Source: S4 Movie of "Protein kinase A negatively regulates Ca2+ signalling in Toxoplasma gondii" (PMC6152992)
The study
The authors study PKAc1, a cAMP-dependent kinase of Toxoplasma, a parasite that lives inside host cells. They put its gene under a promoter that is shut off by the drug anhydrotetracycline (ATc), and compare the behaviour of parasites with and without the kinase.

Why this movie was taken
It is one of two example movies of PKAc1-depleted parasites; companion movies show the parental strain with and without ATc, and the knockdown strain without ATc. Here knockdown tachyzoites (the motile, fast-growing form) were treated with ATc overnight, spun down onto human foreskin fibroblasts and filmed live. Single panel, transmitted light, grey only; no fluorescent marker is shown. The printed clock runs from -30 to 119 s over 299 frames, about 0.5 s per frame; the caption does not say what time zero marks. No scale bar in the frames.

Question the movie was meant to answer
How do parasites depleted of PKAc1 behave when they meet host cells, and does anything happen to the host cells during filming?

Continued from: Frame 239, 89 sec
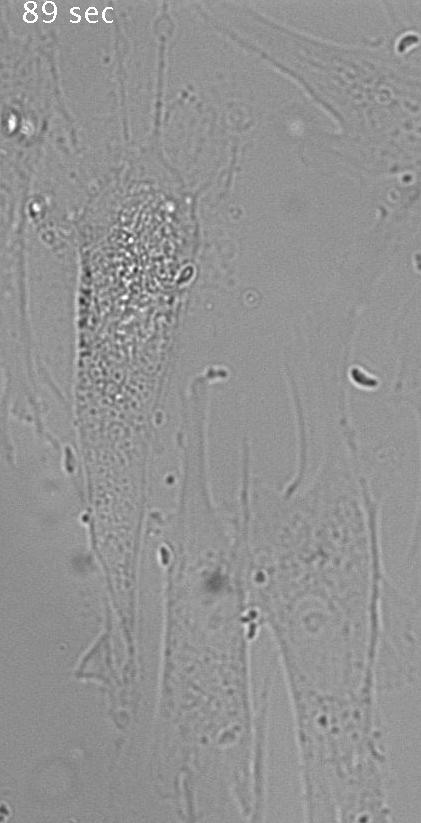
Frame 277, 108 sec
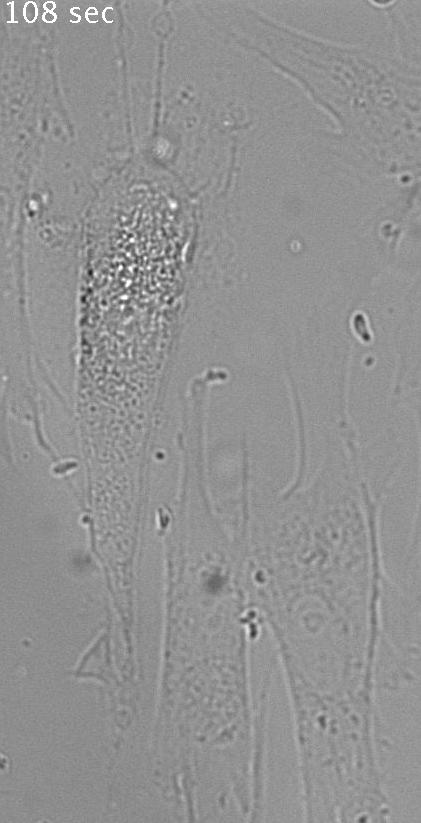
The suspected parasite breaks its long hold at the collapsed fibroblast's flank and rises. It barely shifts from 89 to 105 s, then at 106 s its outline shrinks to a small ring, as if it stood on one end. By 108 s it lies nearly parallel to the margin, about 6 µm farther downstream (7 µm parasite as scale). It now looks narrow and bright, as floating parasites do, while a crescent settled nearby stays dark, so it has probably risen rather than the focus shifted. It may have emerged onto the host's upper surface, though a parasite lifted within a rounded cell could look the same. Lifting one end is part of helical gliding (PMC3906025), but a floating body sweeps past at that moment and the move is downstream, so flow could have pulled it loose. Nearby granules do not follow.

The host neither respreads nor contracts much further, suggesting that its stored tension is largely spent.

Elsewhere, one tachyzoite pivots widely in place as if held at one end, while two others rock and creep 9-13 µm downstream. Their fibroblasts remain spread, so contact alone still does not cause collapse.

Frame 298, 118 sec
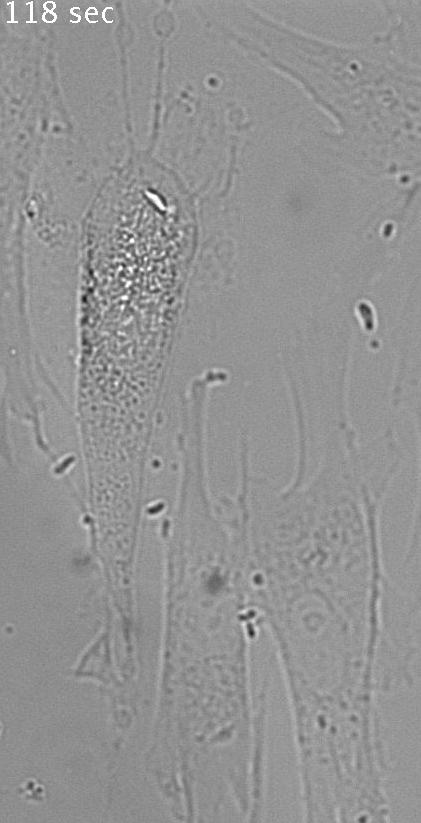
The suspected parasite is still motile, and it now curves around the rounded end of the collapsed fibroblast, which makes gliding the better explanation. It first runs about 9-10 µm along the flank by 111 s (7 µm parasite as scale). This run is downstream, so flow could have helped. It then holds its place until about 116 s, swings over, and in the last second advances roughly 5-6 µm, largely across the flow. The granules do not travel with it, so neither current nor host recoil readily accounts for that turn.

Its path bends inside the visible host margin, as if the membrane were guiding it, although crescent-shaped tachyzoites also tend to glide in curves on open surfaces. It stays bright, as parasites above the plane of focus do, so it may now be on top of the host; its depth remains unresolved. If it is inside, it has never settled, as loss of PKAc1 might cause.

The host neither respreads nor recoils much further. Elsewhere, one tachyzoite pivots widely in place and others turn slightly. Their fibroblasts stay spread, so visible collapse remains confined to one cell.

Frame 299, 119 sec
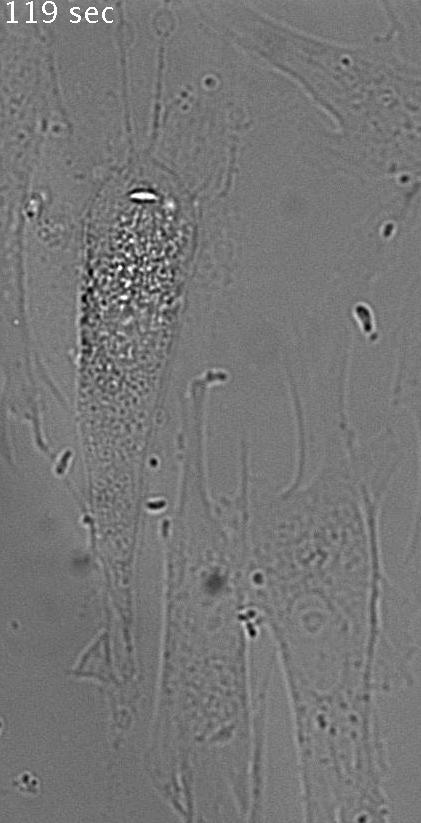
The suspected parasite keeps gliding around the rounded end of the collapsed fibroblast, and this is the best evidence yet that its motor is running. In at most about a second it advances roughly 3 µm (7 µm parasite as scale) and swings about 45 degrees. Its front end bends across and slightly against the flow, while its rear follows. A bright inclusion it has just left stays put with the granules, so neither current nor host recoil explains the turn. The tight curve inside the margin fits a parasite steered by the host's edge, but curved gliding on top of the cell would look similar.

Elsewhere, two tachyzoites pivot by about 20 degrees in place, and their fibroblasts remain spread.

The film ends with one host collapsed and the suspect parasite active and not clear of that cell. Failure to settle without PKAc1 probably explains this, but invasion, host wounding and dependence on the kinase are not proven by this movie alone.

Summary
*Toxoplasma* tachyzoites glide by actin-myosin, grip hosts with microneme adhesins, and must stop moving once inside. Here most extracellular parasites drifted, rocked or pivoted in flowing medium. One anchored on the large granular fibroblast by about -4 s and stood on end. Between 7 and 9 s its outline shrank on the spot while a faint body extended among the host granules, and by 13 s it had moved about 9-10 µm against the flow (taking a parasite as 7 µm), so it probably entered under its own motor. From about 13-16 s that fibroblast collapsed: its granules drew inward, one margin retracted by 25 s and both flanks by 41 s. By 44 s its tail was slipping free, then shortened about 18 µm by 63 s, ever more slowly, like released elastic tension. The suspect parasite was carried with its host until about 44 s, turned crosswise by 52 s and travelled in bursts from 60 s. At 106-107 s it tipped on end and became bright, as if it had risen, then curved around the collapsed cell's rounded end at 116-119 s. The neighbouring fibroblasts stayed spread.

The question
The movie answers this partly. Parasites treated to deplete PKAc1 can still attach (2-6 s), and one probably entered (7-13 s). It then failed to settle, turning from about 44 s and travelling between 60 and 119 s; it may have emerged onto the host at 107 s, but had not clearly left its outline. Its host was visibly injured within seconds of the probable entry: compare 6 s, when the cell is spread, with 31, 69 and 119 s. The injury is clear, and confined to one cell although other fibroblasts also met parasites. In the companion movie of parental parasites with ATc, an entering parasite also loses its halo, but then stays settled for about five minutes in a host that remains spread. The second knockdown movie is described as showing invasion, collapse and renewed motility too. Other work agrees that this kinase prevents premature exit (PMC11321763). Entry, the parasite's depth, membrane rupture and host death are not shown directly here, and one event cannot establish cause or frequency.

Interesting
1. The host contracts, then recoils as its adhesions fail. A membrane breach may admit calcium and activate myosin; perforin-like protein can damage host cells when acid drives microneme secretion (PMC4223073). Retraction is certain; this mechanism is a guess. Image host calcium and a membrane-impermeant dye, with calcium chelated outside, host myosin inhibited before infection, or perforin-like protein deleted in the parasite.

2. The suspect parasite moves in bursts and curves just inside the host margin (60-119 s). It may be trapped in a vacuole or loose in the cytosol, steered by the cell edge, or gliding on top, especially after it brightens at 107 s. Motility is likely; depth is unknown. Use fluorescent parasites, a vacuole-membrane marker, confocal imaging and outside-only antibody staining.

3. Several outside parasites pivot as if held at one end, without invading. Parental parasites also turn in place in the companion movies, so this need not reflect loss of PKAc1. Their adhesin hold may be weak, or flow may simply rock them. Confidence is low. Stop the flow, compare all four strain and drug conditions, and block the motor with cytochalasin D.

